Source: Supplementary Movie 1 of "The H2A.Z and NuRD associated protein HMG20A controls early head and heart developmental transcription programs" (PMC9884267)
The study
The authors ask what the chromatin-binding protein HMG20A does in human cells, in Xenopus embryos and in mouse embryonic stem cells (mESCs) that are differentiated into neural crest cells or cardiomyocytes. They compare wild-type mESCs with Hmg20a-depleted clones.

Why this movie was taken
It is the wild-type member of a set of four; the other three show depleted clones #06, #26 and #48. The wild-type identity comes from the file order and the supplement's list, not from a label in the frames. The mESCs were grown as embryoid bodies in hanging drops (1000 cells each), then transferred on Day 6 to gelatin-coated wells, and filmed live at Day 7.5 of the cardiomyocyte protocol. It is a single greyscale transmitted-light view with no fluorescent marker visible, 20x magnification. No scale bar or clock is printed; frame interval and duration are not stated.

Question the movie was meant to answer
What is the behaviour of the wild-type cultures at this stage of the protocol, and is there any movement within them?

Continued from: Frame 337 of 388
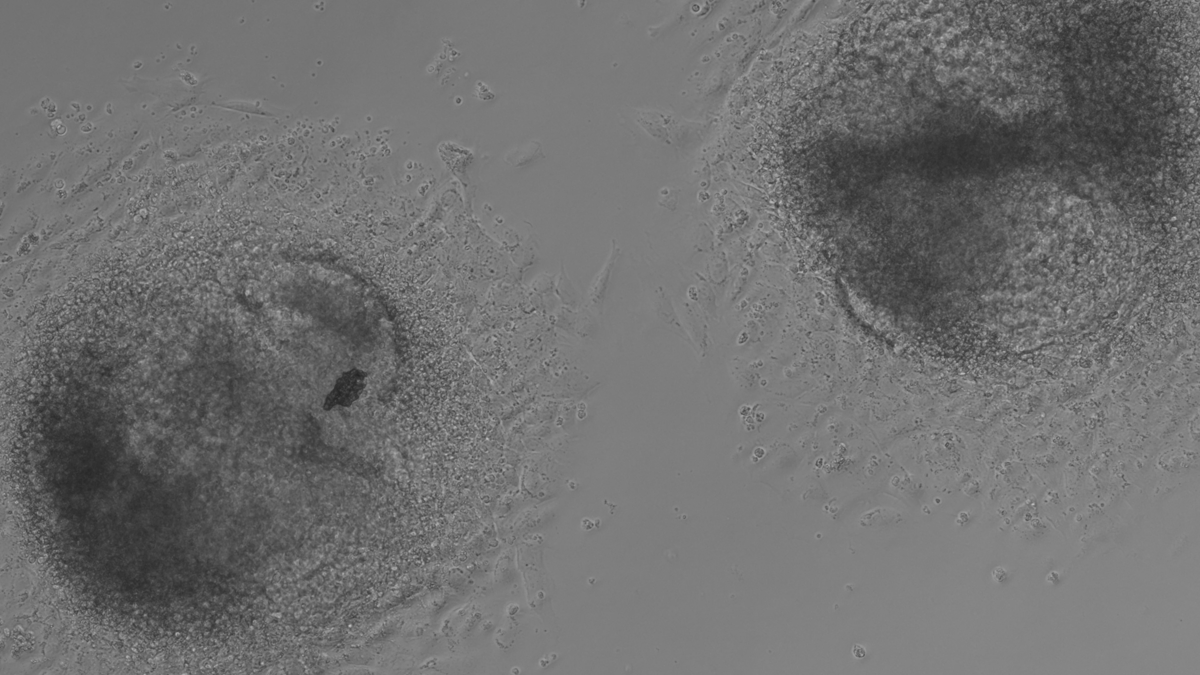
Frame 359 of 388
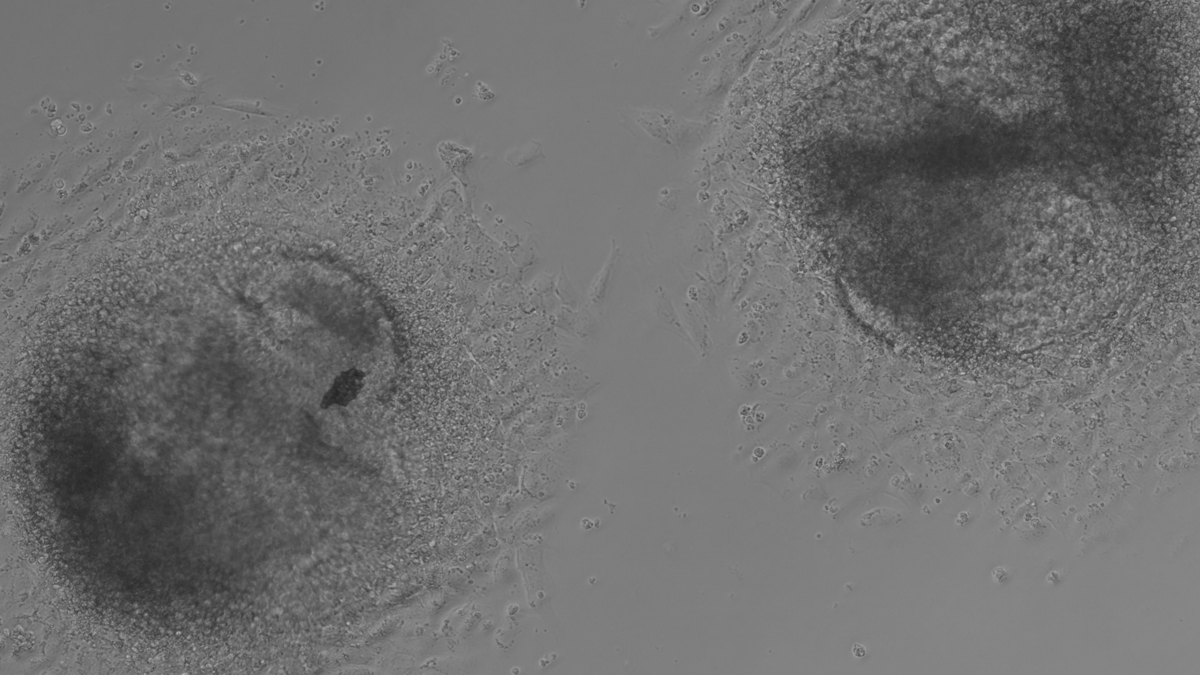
The second embryoid body completes an eighth contraction close to when its own rhythm predicted, and the first contracts again just as the second settles. In the second body, cells are crisp through frame 346, streaked around the dome from 347 to 358 and drawn further inward in the second half of that stretch, and crisp and nearly returned by 359. The same coupled cardiomyocytes probably shorten and release each time, dragging the dense neighbouring tissue while the skirt stays sharp.

At 359 the first body's core is smeared and drawn toward its centre, its crease beside the paler lobe looks longer and its clump has shifted slightly inward, as a passive load would. That is about 39 frames after its last onset, in line with its rhythm.

The second body now lags the first by about 27 frames, while the first follows the second by only about 12. From near-coincidence in the early pairs, the second body has slipped more than half a cycle behind. This favours two independent pacemakers with slightly different periods, although held pictures blur the timing by several frames.

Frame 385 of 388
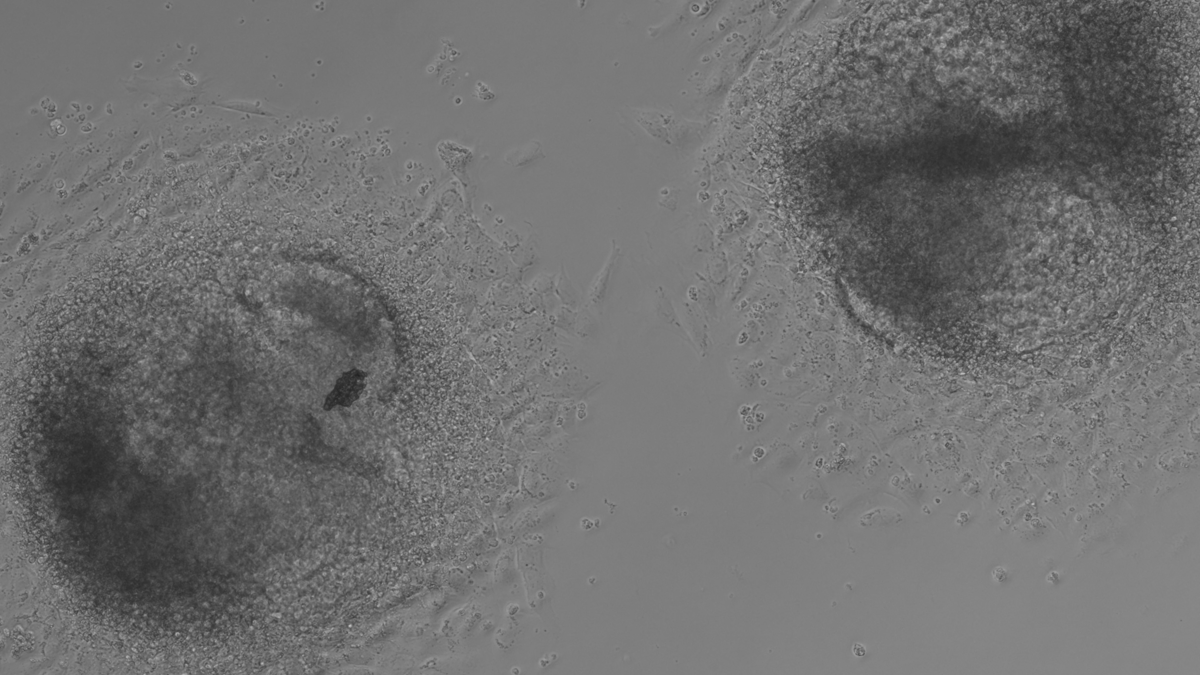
The first embryoid body relaxes from another contraction, then both bodies rest. Its core cells are streaked and drawn inward until frame 364, partly returned and less smeared from 365 to 370, and crisp and almost in place from 371. The clump settles slightly back outward, as a passive load would when calcium is cleared, sarcomeres release and stretched neighbours recoil. The intermediate picture fits a recoil slower than the pull, though held pictures prevent measuring it.

The second body loses only the last trace of its own recoil and then stays at rest, so the first body's contraction has not visibly triggered it. This pause is not a missed beat: its spacing predicts a ninth movement only near frame 393, after the movie ends.

These wild-type cultures therefore contain movement: much of each core is repeatedly drawn toward one place inside it and released, in its own near-regular rhythm. Spontaneously beating cardiomyocytes are the likeliest cause, although no marker identifies them, the beat rate is unknown, and whether HMG20A matters here depends on the depleted clones.

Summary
Two attached wild-type embryoid bodies each repeatedly draw much of their core inward toward one place and then release it. The crisp arrangement between movements is the same each time and is probably rest. The inward pull is quick and the last part of the recoil slower. Probably, pacemaker-like cells reach threshold, calcium rises in coupled cardiomyocytes, sarcomeres shorten and passive neighbours are dragged; calcium clearance and elastic recoil then restore the tissue, while the gelatin-anchored skirt barely moves. No marker confirms these steps. In other mESC-derived cardiomyocytes, spontaneous beating needs L-type calcium channels and sodium-calcium exchange, and calcium release from stores tunes its rate (PMC6042741).

The second body contracts eight times, beginning near frames 28, 72, 117, 163, 209, 253, 300 and 347, about 45 frames apart. Its edge cells travel roughly twice as far as those of the first body. My early idea that its dome held a new configuration after frame 38 was wrong: it returns to the same arrangement every time.

The first body is finishing a contraction at frame 1 and then contracts nine more times, beginning near frames 31, 72, 112, 156, 195, 235, 275, 320 and 359, about 41 frames apart. The two bodies start almost together in the first three pairs, and the second perhaps leads at the very first. The second body then falls behind by about 7, 14, 18, 25 and 27 frames. A reversal and a steadily growing lag favour independent pacemakers.

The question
The movie clearly answers whether there is movement: both cultures move repeatedly, each in its own core. Still skirts and gap cells exclude stage jolts. Inward displacement, full return and near-regular recurrence make spontaneous cardiomyocyte beating the likeliest behaviour. In another hanging-drop mESC protocol, with bodies plated after Day 6, beating in wild-type cultures appeared from Day 8 (PMC10729424), so Day 7.5 is a plausible time.

In the movies of the three depleted clones, judged in the same way, no comparable movement of the cell mass appears, only drifting debris. That fits a need for HMG20A in reaching the beating stage. It does not show whether cardiomyocytes are absent, delayed or present but silent, and one or two bodies per movie are few.

The answer about mechanism is partial. No marker identifies the moving cells. Each picture is held for about seven frames and the frame interval is unknown, so beat rate and contraction speed cannot be given.

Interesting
The two bodies run at slightly different periods and drift in phase, despite cells lying in the gap. Fibroblast-like cells can couple electrically to cardiomyocytes in other cultures (PMC7113375), so this suggests that the sparse gap cells here make no link strong enough to lock the rhythms (moderately sure). Longer calcium imaging, with one body paced, would show whether the other follows.

Each body keeps one steady rhythm through the movie within the blur set by held pictures, and I no longer read alternating long and short intervals in the first body. A single dominant pacemaker site per body would explain this (moderate confidence). Fast calcium or voltage imaging with true timestamps would decide.

In the second body the paler dome moves most, but its cells travel toward the dense tissue at the dome's inner margin. The contractile cells may lie in that dense tissue and pull on a thinner, softer dome, or they may lie in the dome wall and shorten toward a stiffer anchor (the direction is fairly sure, the cause is not). Fast displacement mapping, followed by troponin T or α-actinin staining of the same body, would locate them.

